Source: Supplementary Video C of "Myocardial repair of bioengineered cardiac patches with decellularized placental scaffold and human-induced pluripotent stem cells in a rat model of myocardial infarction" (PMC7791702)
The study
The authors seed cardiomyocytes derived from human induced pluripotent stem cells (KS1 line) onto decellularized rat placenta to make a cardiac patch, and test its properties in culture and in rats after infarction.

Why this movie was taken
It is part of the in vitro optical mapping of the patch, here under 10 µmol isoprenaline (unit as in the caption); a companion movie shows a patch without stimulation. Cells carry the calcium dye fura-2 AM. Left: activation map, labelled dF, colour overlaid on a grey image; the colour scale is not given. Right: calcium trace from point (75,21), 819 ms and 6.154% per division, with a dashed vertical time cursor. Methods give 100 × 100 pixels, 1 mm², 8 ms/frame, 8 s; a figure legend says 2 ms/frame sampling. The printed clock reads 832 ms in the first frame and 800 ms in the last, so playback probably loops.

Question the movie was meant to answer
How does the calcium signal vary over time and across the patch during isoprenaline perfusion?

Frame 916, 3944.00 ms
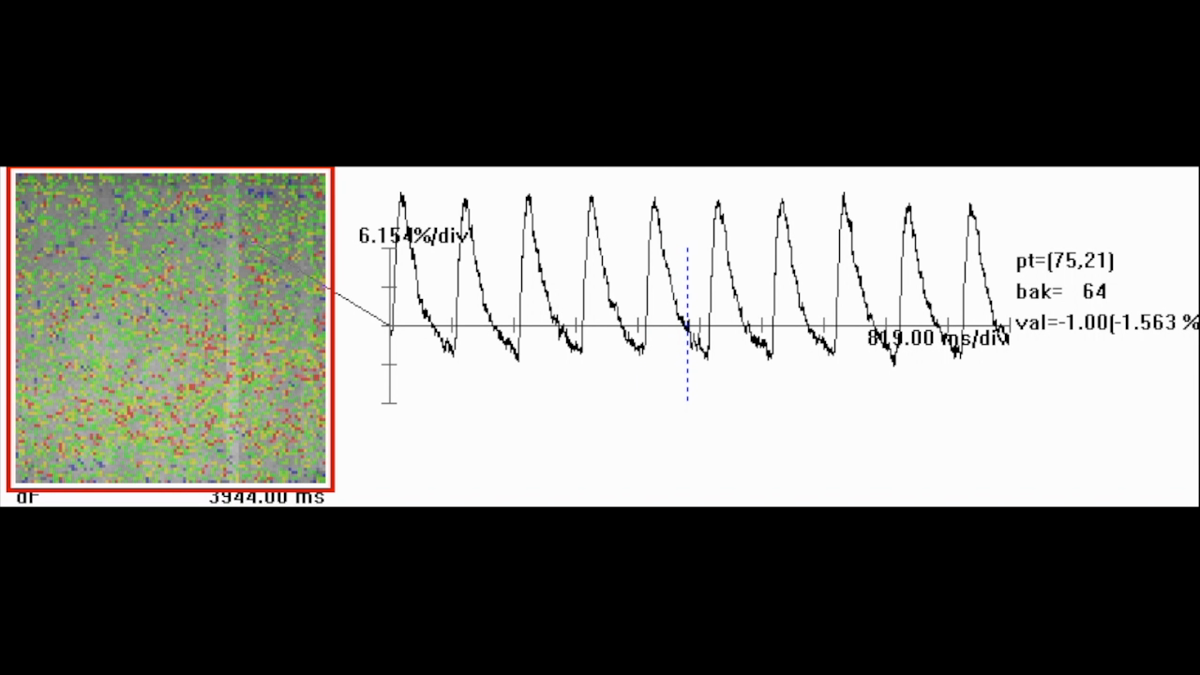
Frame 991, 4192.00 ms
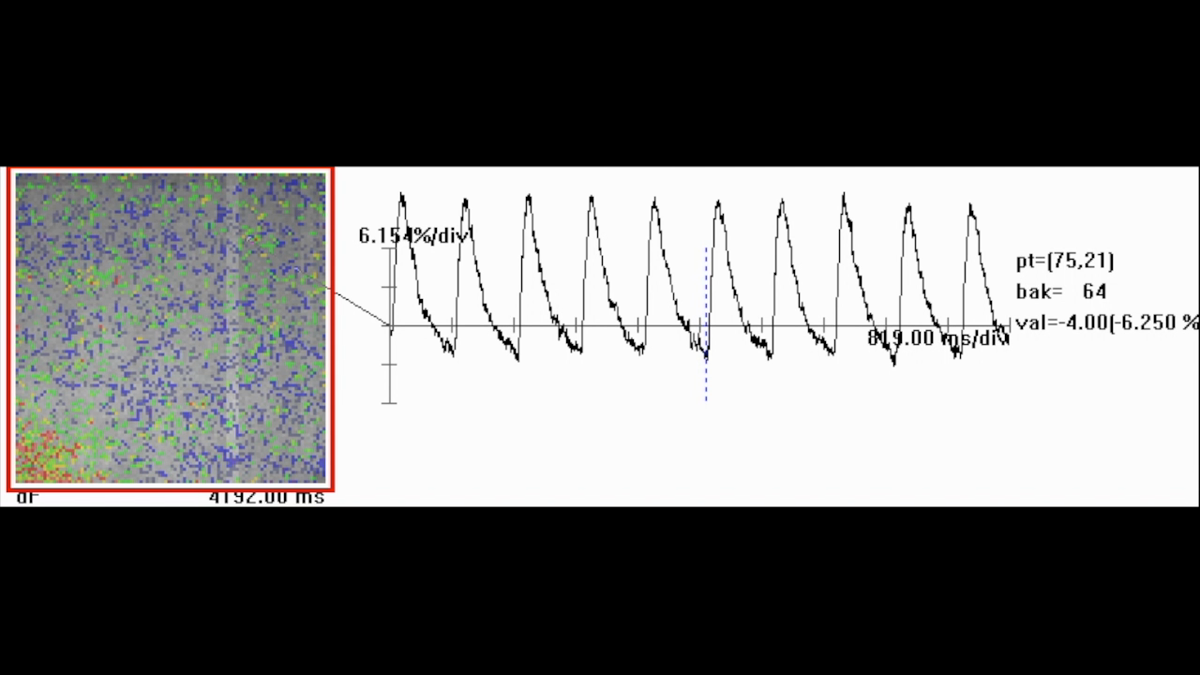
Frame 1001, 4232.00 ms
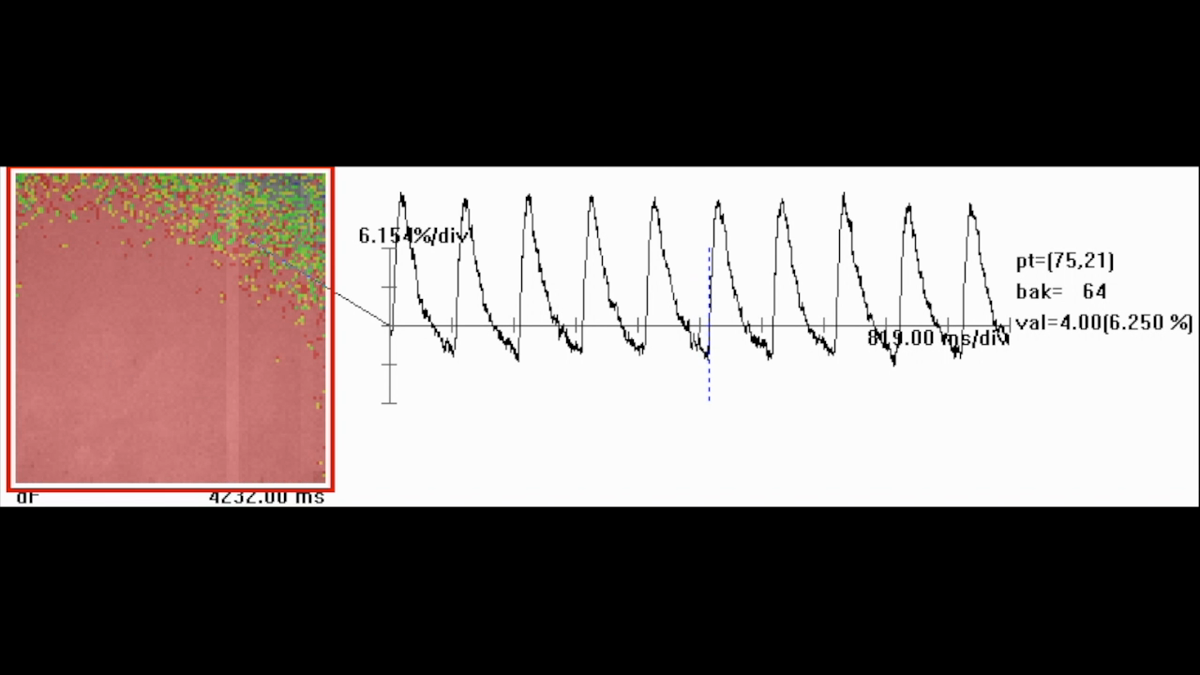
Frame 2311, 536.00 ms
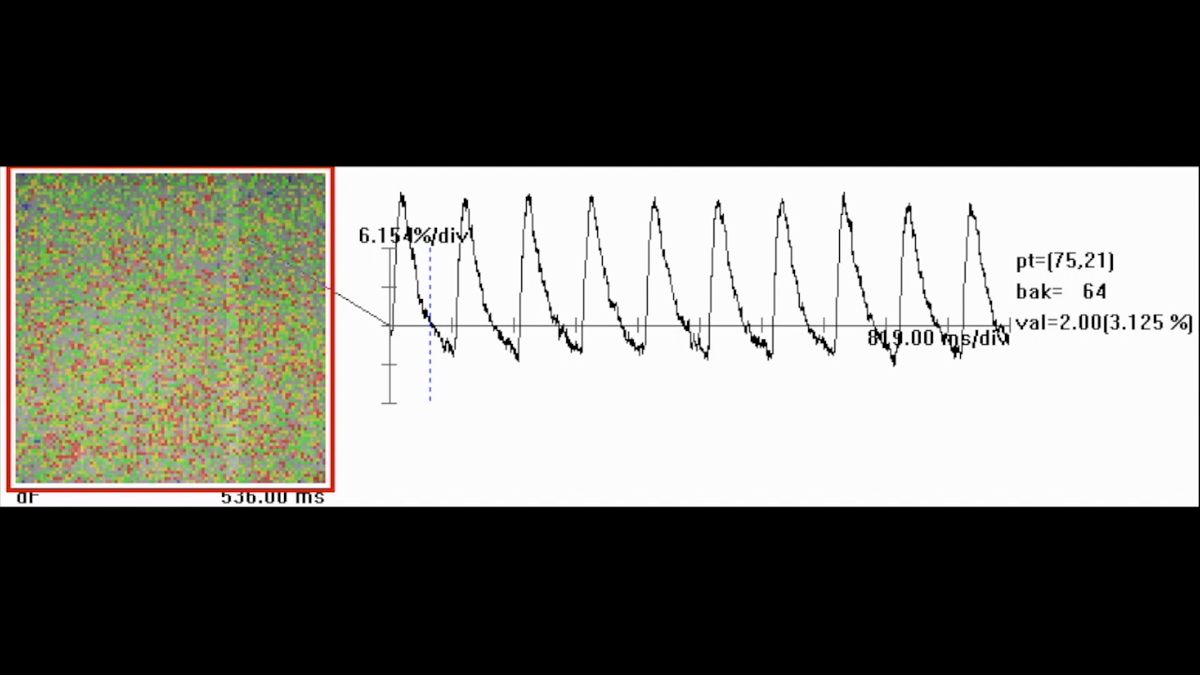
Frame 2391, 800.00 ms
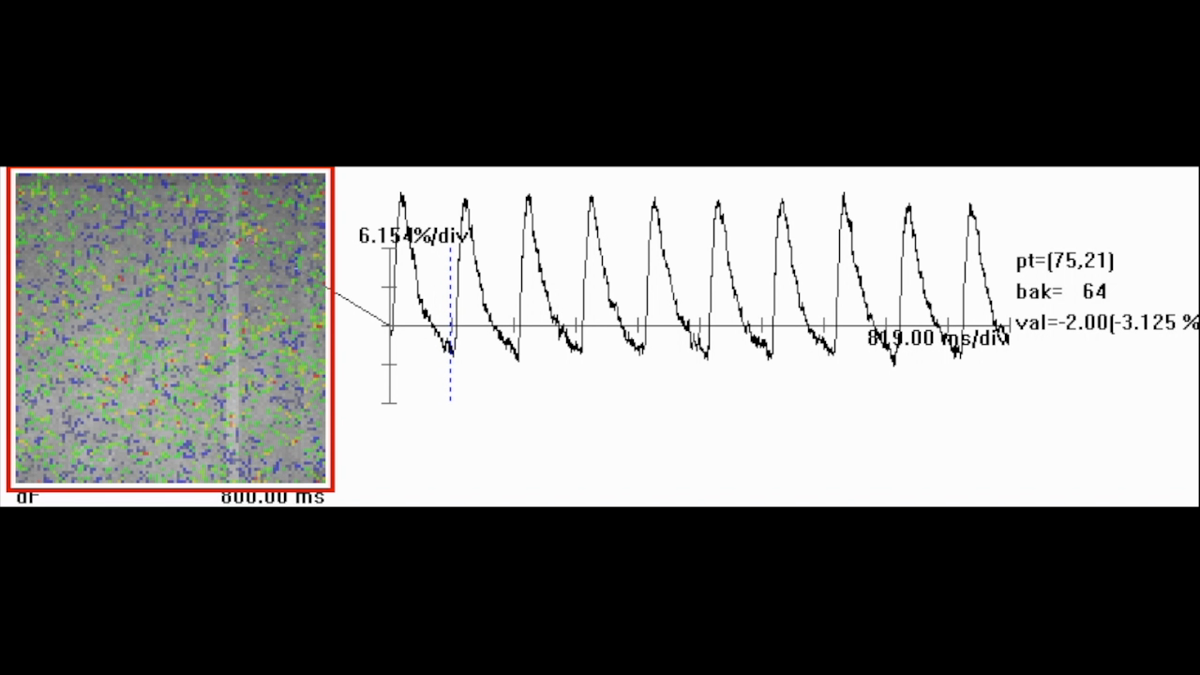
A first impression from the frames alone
The first beat begins almost exactly when the recording begins, suggesting triggered acquisition or pacing. The plotted trace goes straight into an upstroke at its left end. The leading corner first shows a small active cluster at 2516 ms (frame 496). Three cycles of about 836 ms earlier is about 8 ms after clock zero. The quarter-field front at 4192 ms, five cycles back, gives about 12 ms. With a random start, activity this soon after clock zero would be expected only about 2 times in 100. Very even intervals and one fixed corner also fit a stimulus that starts both camera and beat. If so, the rate and origin would report the stimulator rather than isoprenaline-driven pacemaker cells. A manual or beat-triggered start, trimming of the file, or chance could explain it too.

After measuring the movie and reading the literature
First beat starts with the recording, probably by chance
In this one isoprenaline film the first of ten beats reaches the imaged corner about 10 ms after the camera clock starts and the beats are very regular, but no available record shows whether a stimulator was used, and chance remains the likelier reading.

The test that would decide this, the trigger and stimulator record, is not available, and there is no second isoprenaline recording. What follows concerns one recording with ten beats.

Seen: the patch fires almost as soon as the clock starts. The map is quiet at 4 ms, a quarter active at 24 ms and nearly all active at 64 ms. The other nine beats give a period of 836.29 +/- 0.10 ms and predict the half-field time of the first at 33.5 ms; 32.9 ms is observed. The leading corner therefore fires at about 10 ms (inference). The chance of that is about 1-3%, or up to 8% with a later landmark, and the question was asked after the coincidence was noticed.

Untested: the cause. The nearest control is the paper's Fig. 1c. In 0 of 4 paced traces does an upstroke start the record; all four first upstrokes come about 0.26-0.37 s in, read by eye. Such clustering is rare for random phases (0.6%, a check, post hoc), so these may be triggered recordings with a fixed lead that the isoprenaline trace lacks. But at 2.4 cm/s a 0.3 s lead is also what 7 mm of conduction would give, and the patch is 10 mm wide, so a closer electrode could remove it. The rate matches 0 of 4 stated pacing rates. A lower-left start is weak evidence for an electrode, since the single unstimulated wave in Video B also leaves its right side until last.

The first beat has the direction, speed and pre-beat signal of the other nine, so the rhythm was probably already running when recording began. Trimming is unlikely because the record is a full 2048-sample buffer (inference).

Regularity is the better lead for pacing. Half-field intervals have an SD of 0.9-1.6 ms, which simulation makes unlikely for true jitter of 3 ms or more. Against this, the spread is about 2.7 ms at 80% of the field and about 7 ms at the corner, where 20 ms display steps limit timing. The nearest paper opened, PMC6773847, gives a mean CV of 3% in 19 spontaneous hiPSC clusters, over longer records without the drug. Regularity would support pacing of any kind, not a camera lock.

My conclusion: the timing is real; the trigger reading is undecided and less likely than chance. Judgements: unpaced beating started by chance 60%, camera-locked stimulus 18%, unlocked pacing 12%, manual or beat-triggered start or trimming 10%.

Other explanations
1. Stimulus locked to camera (about 18%). For: corner active at about 10 ms; half-field interval SD 0.9-1.6 ms; one beat in 8.2 s without drug against ten with it (same patch or not is unknown). Against: 0 of 4 paced traces starts this way, the rate is none of those stated, no trigger or electrode is described with isoprenaline. If the rhythm was already running, the camera was locked to a running stimulator rather than starting it.
2. Paced at about 72/min, camera not locked (about 12%). For: regularity. Against: undeclared, rate not round. The start phase is then still chance.
3. Manual or beat-triggered start, or trimming (about 10%). The full 8192 ms length makes trimming unlikely; the others cannot be tested.
4. Artefact of the trace start: explains the raised first foot, but the map shows a full wave between 4 and 64 ms independently; rejected as the main cause.

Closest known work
Nearest: PMC6773847 (opened): 19 spontaneous hiPSC clusters, 1.26 Hz, mean CV 0.030, SDSD 11.3 +/- 2.9 ms (SEM). Same quantity and similar rate; longer records, no isoprenaline, electrodes and not calcium maps. Individual clusters may be much steadier than the mean.
PMC7791702 (source, opened): plots the trace; start phase and regularity not discussed in the passages read.
PMC10487143 (opened): review; spontaneous activity recorded first, then pacing at 0.5-3 Hz.
PMC8178324 (opened): interval variability of hES clusters; no low-CV bound in the passages read.
PMC11190318 and PMC4690607 (opened): isoprenaline on hiPSC-CMs; no jitter or start-phase data in the passages read.
Left as new: only the measured start phase and interval spread of this one recording.

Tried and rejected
Linear frame-to-time fit: playback speed drifts. Digit matching with wrong thresholds: failed the anchor check; corrected in a check. The quarter-field crossing caught noise at 1319 ms and missed the 1700 ms beat. Plotted-trace onsets: labels overlap the first beats and one pixel is 13 ms; used only for feet and peaks. Cursor detection failed in Video B; clock read by eye. Video A motion: camera drift dominates, no beat found. No speed comparison of Videos B and C: B has only one frame during the wave. No further run was made at revision because the call allowance was nearly spent; the changes there are recounts, hand-worked SDs and the electrode-distance caveat.

